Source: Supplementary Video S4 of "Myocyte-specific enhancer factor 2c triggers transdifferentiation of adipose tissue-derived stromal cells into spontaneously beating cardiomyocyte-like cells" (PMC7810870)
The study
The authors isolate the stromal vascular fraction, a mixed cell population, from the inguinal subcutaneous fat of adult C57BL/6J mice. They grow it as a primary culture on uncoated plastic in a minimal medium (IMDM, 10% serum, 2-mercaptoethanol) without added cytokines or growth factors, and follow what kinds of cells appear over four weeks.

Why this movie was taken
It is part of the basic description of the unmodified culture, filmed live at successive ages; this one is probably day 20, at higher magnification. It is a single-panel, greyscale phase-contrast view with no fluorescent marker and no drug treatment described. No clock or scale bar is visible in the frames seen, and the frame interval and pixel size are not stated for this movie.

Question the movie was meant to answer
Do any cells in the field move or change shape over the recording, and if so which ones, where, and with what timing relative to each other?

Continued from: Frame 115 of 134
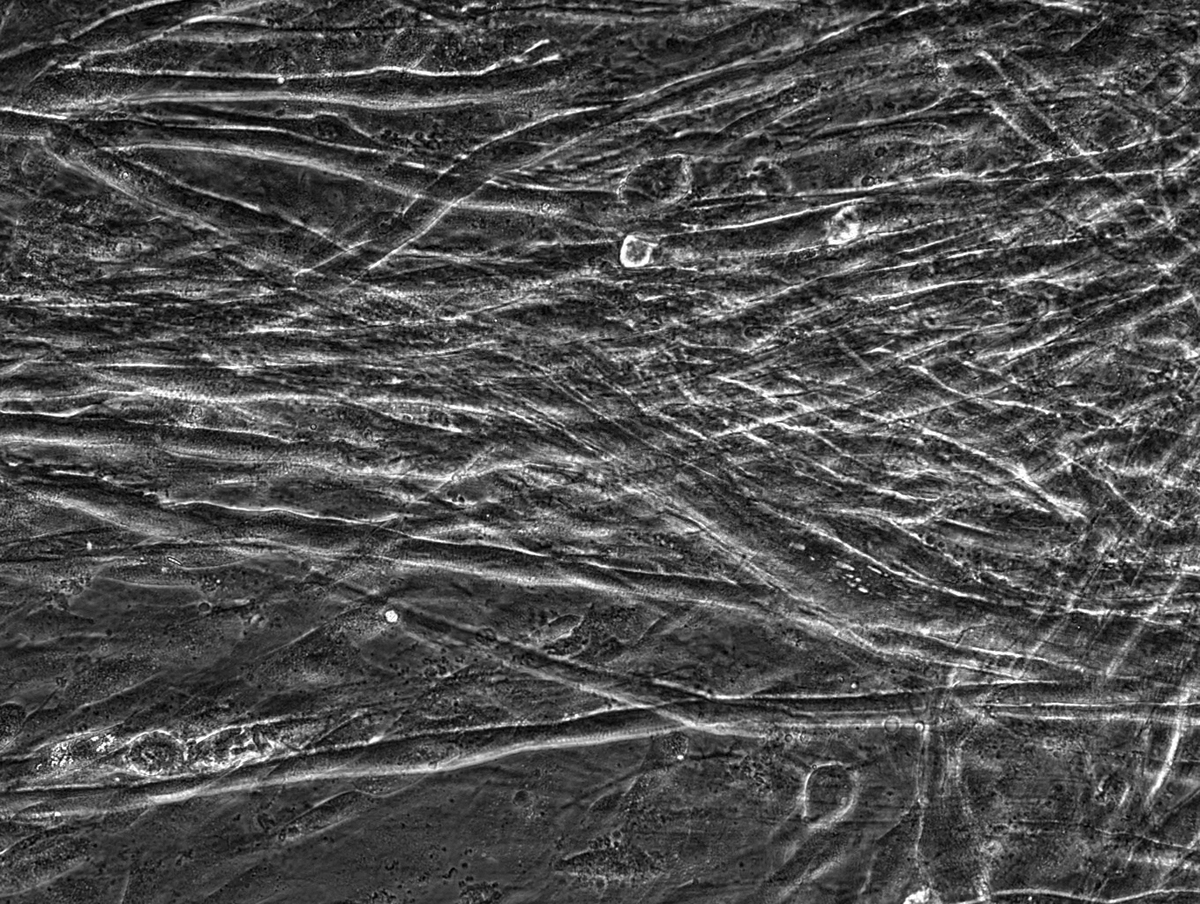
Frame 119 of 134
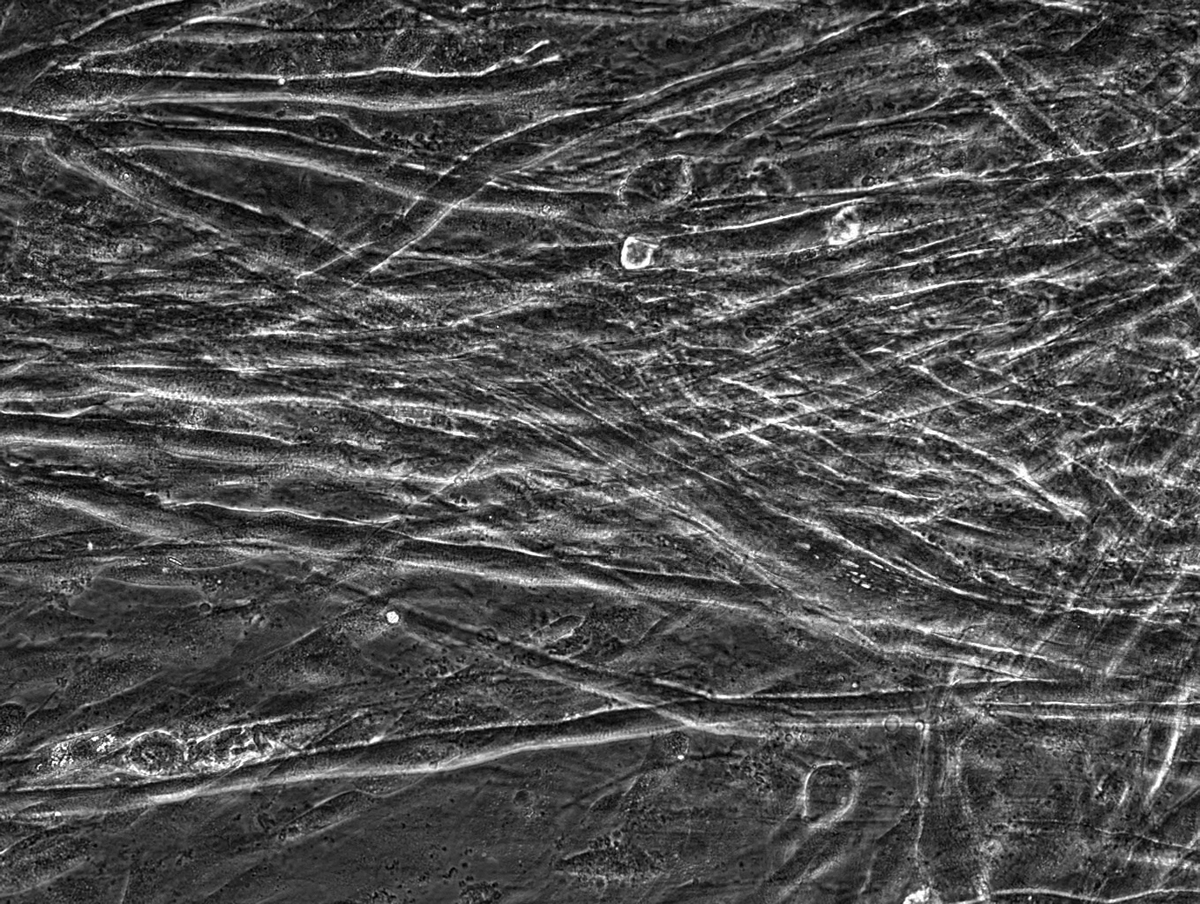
The central band twitches again, going from rest to nearly full shortening within one frame. Its crossing cells hold almost still from frame 116 to 118, with the fine line across the core intact. At 119 that line is displaced and the crossing cells lie farther along the usual diagonal, while the inclusions farther along have moved almost as far, away from the core. Many edges remain fairly sharp, so the frame shows the shortened state rather than the stroke itself. Such an abrupt onset from a quiet baseline again suggests a calcium-triggered actomyosin burst, with the core perhaps partly towed.

This twitch comes 13 frames after the onset at 106, but nine after the follower at 110; likewise, 84 came eleven after 73 and seven after 77. If the followers were true activations, they may have reset the pacemaker, though two examples cannot separate that from irregular firing.

The rounded cell near the core and the upper straps follow by smaller amounts and are probably towed, while the granular cell shows no contraction.

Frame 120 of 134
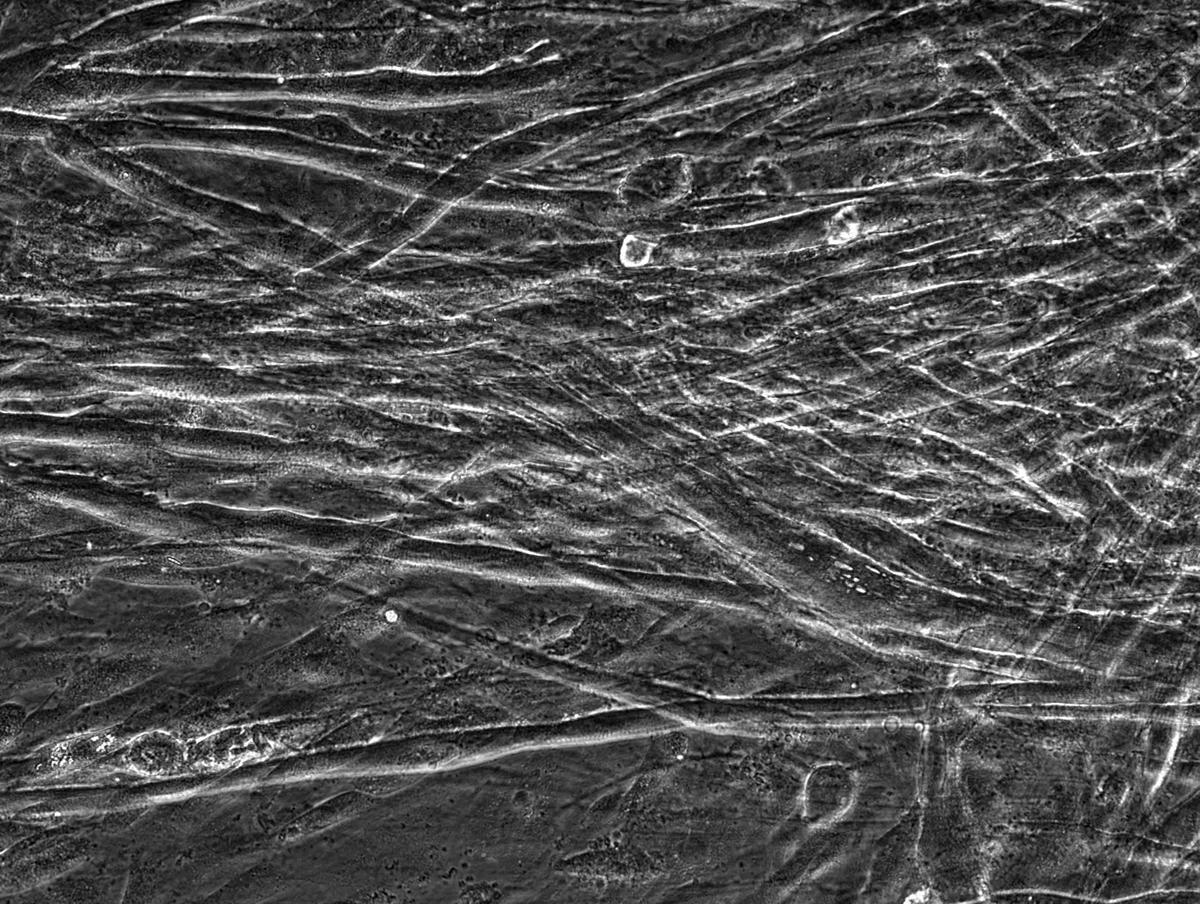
The central band has already relaxed almost completely from the twitch caught at frame 119. Within one frame its crossing cells return most of the way to their resting arrangement, the fine line across the core is back, and the inclusions farther along have returned as well. Earlier contractions held their shortening for several frames and took several more to relax, so this one appears far briefer.

Two readings are possible. The calcium rise may have been short, with cross-bridges releasing early and little hold. Or the frames are farther apart in time here, so that most of the cycle fell between them; the sharp, already shortened band at 119, with no smeared stroke before it, hints at this. The frame interval is unknown, so twitch duration should not be compared across the movie with confidence.

The rounded cell and the upper straps return with the band, as towed tissue should, and the granular cell shows no contraction.

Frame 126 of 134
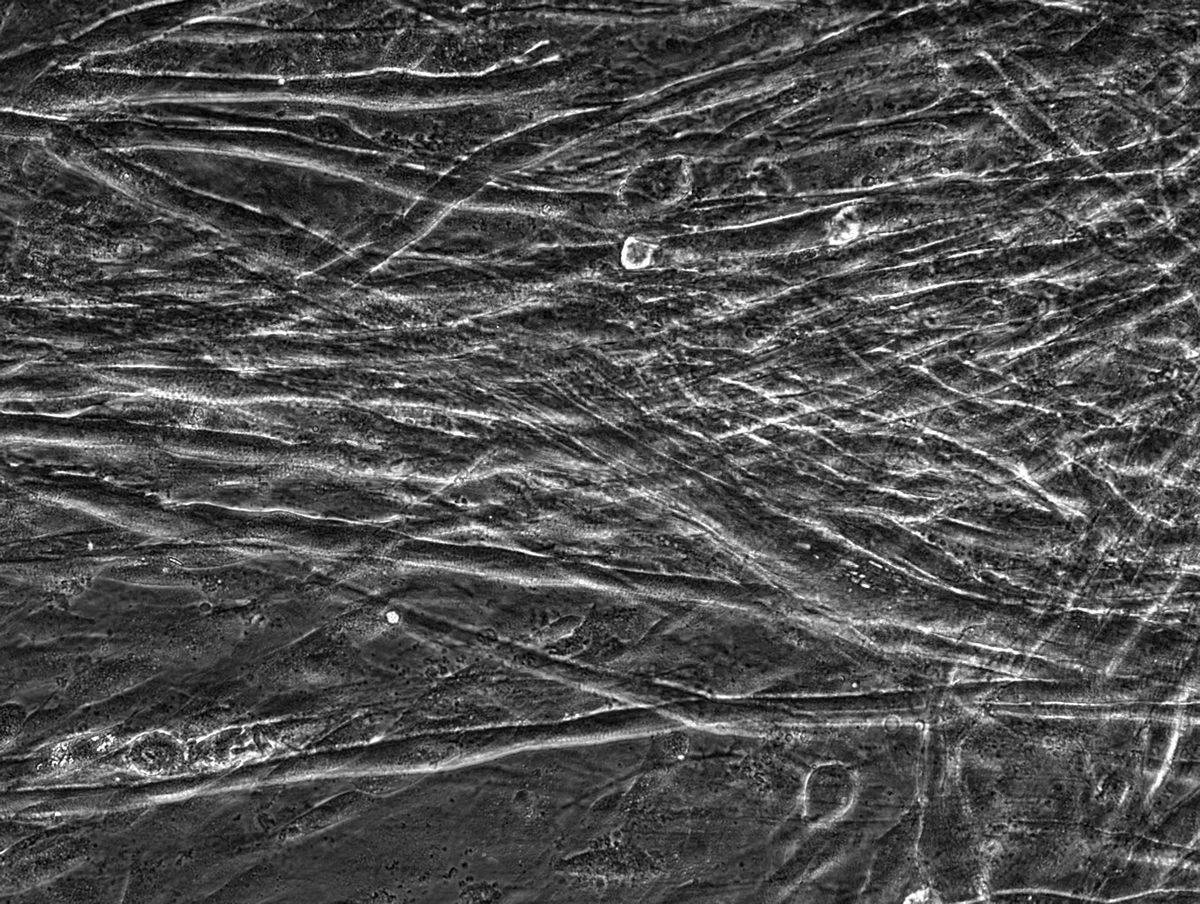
The central band rests after the twitch at frame 119, then contracts again at frame 125 and shortens further at 126. Its crossing cells hold close to rest from 121 to 124. At 125 the core streaks abruptly along its diagonal, as expected of a calcium-triggered actomyosin burst; by 126 its edges are sharper and more displaced, and the inclusions farther along have moved a comparable distance away from it. No second contraction followed the twitch at 119 within four frames, which joins it to those at 55 and 84.

The six-frame interval starts from a settled band, so recoil is unlikely. It is shorter than the usual eight or nine, though spacing in frames may not reflect even time here.

The weak outward tug on the far-end side recurs at frames 122 and 123 while the band is quiet, again pointing to a separate source. The tissue below the rounded cell moves at 125 by about a third as much as the core, as in earlier contractions, so it is probably towed rather than newly firing. The granular cell remains still.

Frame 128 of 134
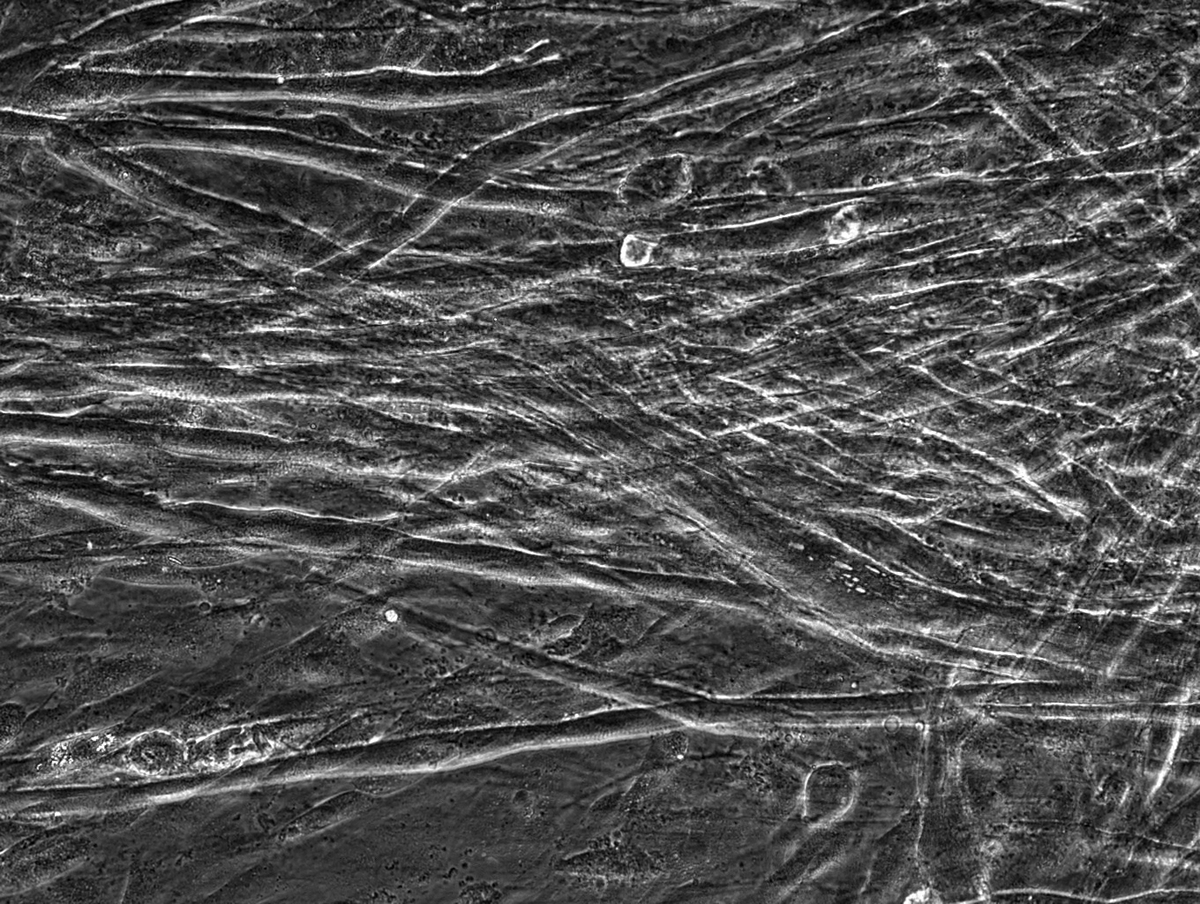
The central band relaxes from the twitch at frame 125. Its crossing cells, fully displaced at frame 126, are about two thirds of the way back by 127, when the fine line across the core can be made out again, and essentially at rest by 128. The inclusions farther along the band trail the core, still more than half displaced at 127. As after earlier twitches, this fits calcium being cleared and cross-bridges releasing while stretched matrix and neighbours restore length; cells near the far end may release last. Recovery to much the same arrangement after a six-frame interval suggests the short gap left no lasting contracture.

No second contraction is added by frame 128, so this twitch has no follower so far, unlike those at 73 and 106.

The weak outward tug shows again at 127 and is nearly gone by 128, faster than its usual decay of three or four frames. Band and tug seem unlikely to speed up together, so frames may be more widely spaced in time in this part of the movie. The rounded cell and tissue below it return with the band, and the granular cell stays put.

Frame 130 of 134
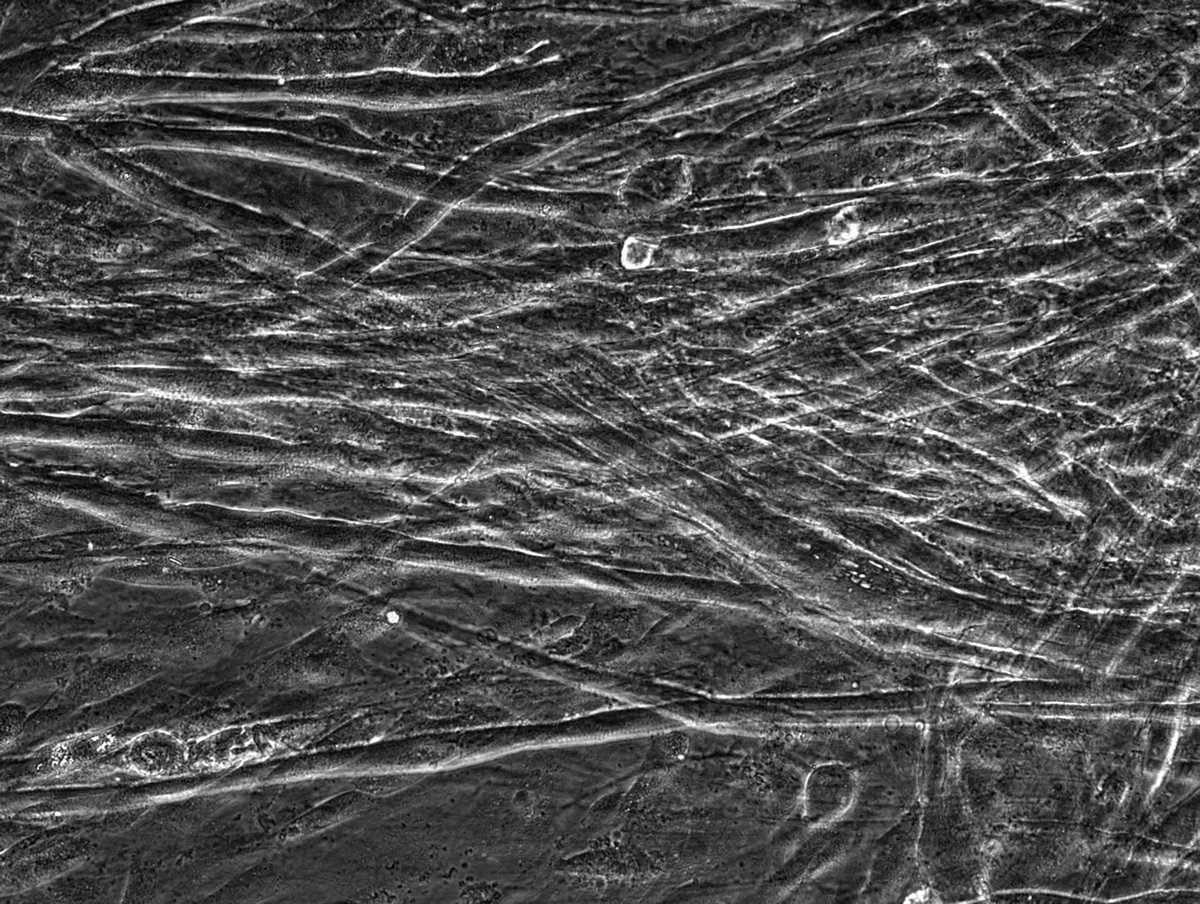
The central band is contracting again, only five frames after the twitch at frame 125. Its crossing cells hold their resting arrangement through frames 128 and 129. By frame 130 the fine line across the core is lost, the crossing edges lie well along the diagonal, and the inclusions farther along have moved nearly as far, away from the core. The displacement is as large as at 119, so this is a full contraction, and as it starts from a settled band, a new calcium-triggered actomyosin burst is likelier than leftover recoil. Edges are displaced but fairly sharp, so the frame shows the shortened state rather than the fastest stroke.

The last intervals, from 110, shorten from nine frames to six to five. The pacemaker may be speeding up or firing in a cluster, but contractions also look briefer in frames here, so part of the trend may come from wider spacing between frames.

The rounded cell near the core and the upper straps follow by smaller amounts and are probably towed, and the granular cell stays still.

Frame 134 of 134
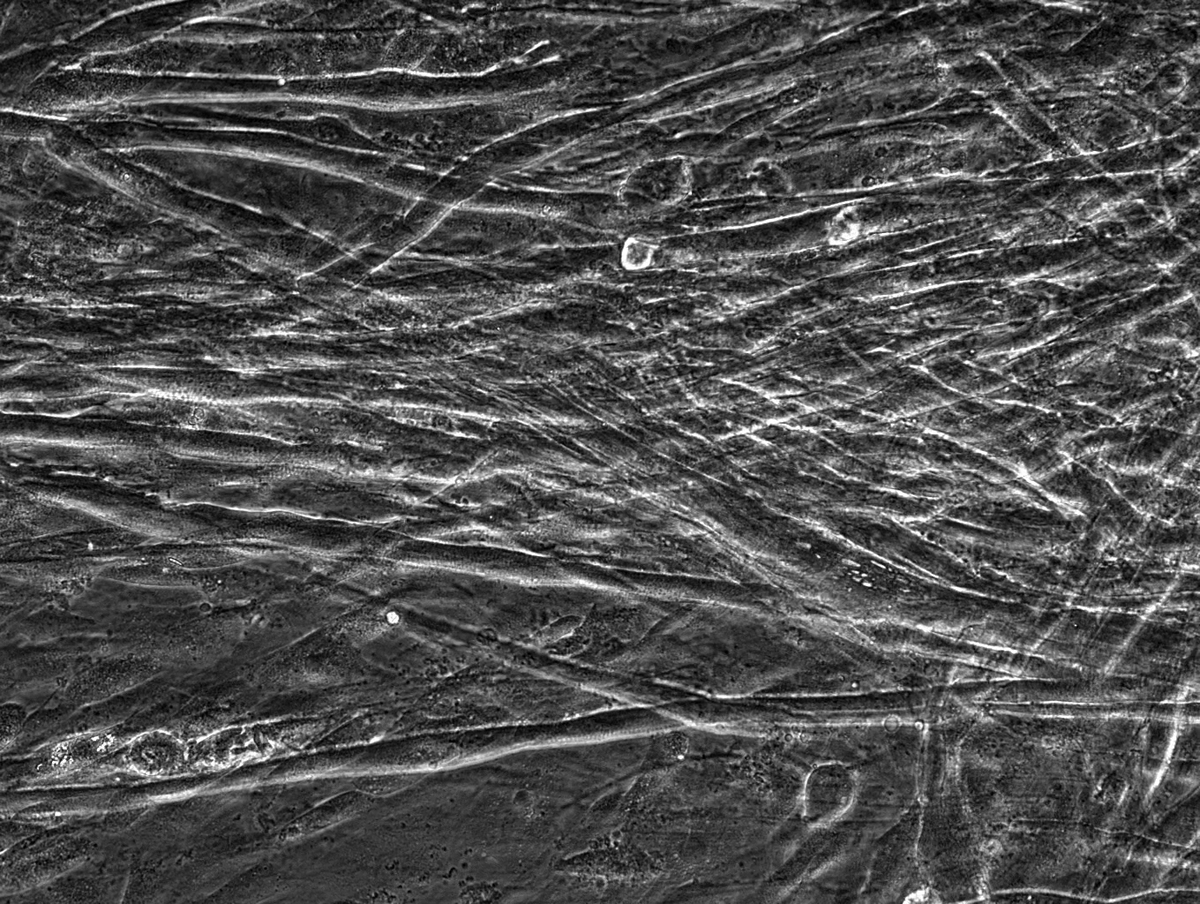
The central band stays shortened after the stroke at frame 130 and then contracts further, so the movie ends in mid-contraction. Its crossing cells ease back only slightly at 131, move out again at 132, and by 133 and 134 are displaced about a third farther than at 130, among the largest displacements seen. This is the third pair of its kind, after those starting at 73 and 106: a second activation arrives before relaxation and adds to the first. The lengthwise lines still running through the core at the end belong to this shortened state, not to a failure to recover, since no relaxation has yet been filmed.

The rounded cell and the straps near the core are pulled farther along with the band, while the granular cell holds position. Across the movie, the band and the tissue around the inclusions shorten abruptly, relax and repeat irregularly, and displacement in neighbours fades with distance, as towing predicts. Spontaneous calcium-triggered contraction remains the probable cause, but cardiomyocyte-like cells, myotubes or other contractile cells cannot be told apart without markers or calcium recording.

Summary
Stromal cells from fat have built a dense, layered sheet in which one central band of crossing cells contracts spontaneously. The movie opens during a shortening stroke. Further strokes begin at frames 12, 21, 29, 55, 73, 77, 84, 106, 110, 119, 125 and 130, with a further one at 132 to 133; the movie ends with the band shortened. Each stroke takes about a frame. Shortening is then held, usually for a few frames, and relaxes over several more to nearly the same arrangement, so crawling is not the main process. The probable mechanism is calcium-triggered actomyosin shortening, after which stretched matrix and neighbours restore length; calcium was not measured.

Firing is intermittent. An early run with onsets eight to eleven frames apart is followed by real pauses from about frame 38 to 54, 61 to 72 and 91 to 105. Late twitches look briefer and closer together, but time between frames may not be constant there.

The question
Yes, some cells move and change shape. The band's core and the refractile inclusions farther along it move most, by similar amounts and in the same frame. The rounded cell near the core is carried roughly a quarter to a third as far, and the long straps above it less, always in step with the band; the granular cell and flat cells below are almost still. At onset no delay can be resolved. On relaxation the inclusions trail the core by about a frame in all seven contractions that could be timed.

A second, much weaker movement draws the far-end side of the field outward, peaking near frames 11, 41, 49, 61, 74, 91, 97, 123 and 127, often while the band is silent. The movie answers where movement occurs and gives its order in frames, but not in seconds, and it does not identify the cell type or fully separate active from towed cells.

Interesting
First, the core moves toward the band's far end, while the inclusions move away from the core and relax late. Displacements converge below the core and just beyond the inclusions, while tissue behind the core is stretched. Force probably arises toward the far end, with part of the core towed. I am confident of the pattern, moderately of its cause. Calcium imaging, then cutting the band by laser, would test it.

Second, three contractions, from 73, 106 and 130, gain a second, larger movement three or four frames later, before relaxation. Recoil is excluded. Either the same cells are reactivated and their tension sums, as in unfused tetanus of skeletal muscle (PMC5021327), or a second group fires late. Heart-like cells would usually resist summation, yet beating cells from mouse fat stroma can show mixed cardiac and skeletal traits (PMC4206990). Calcium or voltage recording per cell, with troponin and α-actinin staining, would decide.

Third, the sheet appears to hold two independent beaters. A wider view that includes this field, from the same culture, shows a thick sheet margin beyond the far-end side beating on a different rhythm from the band; it is the likely source of the weak tug. The two are mechanically linked but apparently not paced together, so electrical coupling between them is probably poor. Confidence in two sources is high, in the coupling low. Dye transfer, connexin staining and gap-junction block would help.

